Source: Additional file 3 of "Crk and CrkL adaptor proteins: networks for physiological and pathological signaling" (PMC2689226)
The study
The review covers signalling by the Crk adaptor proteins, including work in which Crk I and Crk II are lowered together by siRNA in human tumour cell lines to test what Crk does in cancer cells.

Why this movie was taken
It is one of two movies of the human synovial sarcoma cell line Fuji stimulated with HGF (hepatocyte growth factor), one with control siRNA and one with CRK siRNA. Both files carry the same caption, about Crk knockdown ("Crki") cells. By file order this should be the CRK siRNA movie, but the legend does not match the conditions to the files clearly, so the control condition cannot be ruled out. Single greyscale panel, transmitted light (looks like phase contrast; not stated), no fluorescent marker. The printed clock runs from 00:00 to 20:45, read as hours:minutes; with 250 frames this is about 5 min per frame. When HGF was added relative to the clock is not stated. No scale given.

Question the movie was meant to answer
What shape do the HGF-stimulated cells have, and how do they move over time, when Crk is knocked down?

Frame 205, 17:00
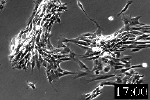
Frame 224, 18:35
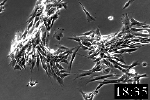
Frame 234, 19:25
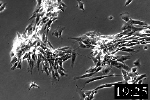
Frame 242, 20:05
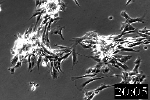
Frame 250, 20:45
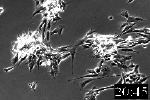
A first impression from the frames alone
Separate islands compact into dense, spiky masses over the same few hours. Seen: after hours of little net change in spread, the left flank, the left upper lobe and the right island's middle all become bright, dense and spiky from about 18:20, most clearly by 20:05-20:45, while open background looks unchanged. Inference: the masses are far apart and joined only by thin cords, so a cue shared through the medium (HGF or nutrient depletion, pH, accumulated matrix or protease activity), or a common crossing of a contractility/adhesion threshold as in tissue dewetting, is more likely than a purely local event. Two isolated spheres collapse at 18:30-18:45, near the onset, which adds to the suspicion of a shared stress. No cause was measured.

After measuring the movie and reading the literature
Tumour cell sheets bunch up late in filming
In one movie, two sheets of moving sarcoma cells shrink and thicken into bright clumps after about 18 hours, just as the whole picture dims by about 9%, so a shared cue is possible but a disturbance in the dish or microscope cannot be excluded.

What cannot be shown comes first: no height, force, medium or lamp record exists, only one field was filmed past 18 hours, and the other movie ends at 14:45. The shared-cause idea is therefore untested.

The late compaction itself is real. The left flank, upper lobe and right island's middle all end brighter and denser, with elongated cells radiating as spikes. Two of these three masses also lose area in an unusual way: between frames 217 and 247 the lower left loses 13.5% and the right middle 10.8%, and none of 187 earlier windows of that length fell as far. They begin at about frames 221 and 222 (18:20), together only to within about 25-50 minutes. Dimming and blur controls do not reproduce the change, although fine contrast declines slowly afterwards.

Three parts of the first description fail or need narrowing. The upper lobe's loss is ordinary for that region, has no datable onset and is cut by the frame edge; it had also been dense at 12-16 hours and loosened. The far-right arm grows by 4%. Density does not rise together: on the left it was climbing before frame 217 even in uncorrected counts, while the other two masses were then at a low; exact density onsets are biased by clipping. And the background does change: all five empty areas measured dim, mostly between frames 218 and 223, by a gain-like loss reaching about 9%, the largest such step in the movie. Both bright spheres followed turn to dark ghosts at frames 224 and 226, while neighbouring round cells stay bright.

So something affected the whole picture as the cells began to retract. A change in lamp, temperature or medium would make this a likely experimental disturbance; automatic camera gain would make the step uninformative. Movement did not stop. I favour slow contractile piling-up that sped up at about 18:15; a shared cue and local thresholds are about equally likely.

The paper neither mentions nor plots this in the passages and figure read. Its legend calls CRK-siRNA cells flat and static, which fits the other movie better, so this may be the control and no link to Crk loss should be drawn. The nearest known result is active dewetting of RAS-transformed epithelial islands; two-to-three-dimensional change is also known in spindle myoblasts. What is left is an unreplicated case in another cell type. Next test: several fields with logged lamp, gain and temperature, and medium exchange before 18 hours.

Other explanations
1. Focus drift or exposure change as the whole cause. Against: image dims, blur and dimming controls do not reproduce it, outlines rearrange. For: fine contrast declines after frame 230 and dimming distorts brightness timing. 0.07.
2. Automatic camera gain as the cause of the dimming. For: background declines slowly as cells brighten over the movie; the true camera field may be larger. Against: bright fraction did not rise in left or right masses in frames 217-223 (.136->.116, .111->.115; the upper lobe changed .116->.122). 0.35.
3. Change of medium, lamp, temperature or condensation, or an intervention, around 18:10, as the cause of the dimming. For: gain-like step in 5 of 5 areas, 2 of 2 spheres ghosting. Against: no image shift, no arrest. 0.45. None can be tested from the file.
4. Independent local dewetting thresholds. For: staggered density, earlier upper-lobe episode, growing right arm, early left and right area changes nearly uncorrelated (0.15, few windows). Against: close area breakpoints. 0.40.
5. Gradual depletion of HGF or nutrients, or pH drift. Predicts no optical step; unmeasured. 0.15.
6. Rounded mitotic or dying cells make the bright pixels. For: rounded-spot count 2-3 to 4.3 per frame at the end. Against: counter also picks up bright bits of clumps; shapes are broad and spiky. 0.1.

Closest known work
Nearest, PMC8514103 (passages opened): HRAS-transformed MCF10A islands prime for about 24 h, then abruptly retract into compact 3D aggregates by active dewetting, prevented by ROCK or myosin II inhibition; 16 transformed islands, forces and height measured. Same: flat sheet, delay of many hours, then compaction. Differs: epithelial, micropatterned soft gel, induced oncogene. Left as new here: only that spindle sarcoma islands, 2 in one field, do something that looks similar, near a field-wide dimming.
PMC10019763 (passages opened): spindle C2C12 myoblasts form ordered crisscross bilayers at stationary defects days after confluence, and it cites cell mounds of neural progenitors; so 2D-to-3D change in spindle cells is known. Differs: no late area loss of free islands in the passages read.
PMC7961105 (passages opened): Crk knockdown left glioblastoma shape unchanged, CrkL or double knockdown shrank cells; no island compaction in those passages.
PMC5567493 (abstract opening only): TGF-beta and synovial sarcoma motility.
PMC2689226 (source): nothing on this.

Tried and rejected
Fixed-box mean brightness: masses move through boxes. First stable-background mask caught cells early on, so only late values used. Peak smoothed brightness gave breakpoints scattered from 206 to 228 in the three masses. Dense-pixel timing: biased either way by clipping plus dimming, so not used to date a shared onset. Neck between left lobes did not thin steadily (34.0 to 36.0). Fixed specks as a focus test: spoiled by cells. Upper lobe as a third synchronous mass: withdrawn. Sphere ghosting as a focus jump: rejected, switches two frames apart, neighbours stay bright. No direct literature match for island dewetting, acidity or osmolarity clustering, Fuji aggregates or HGF sarcoma movement.

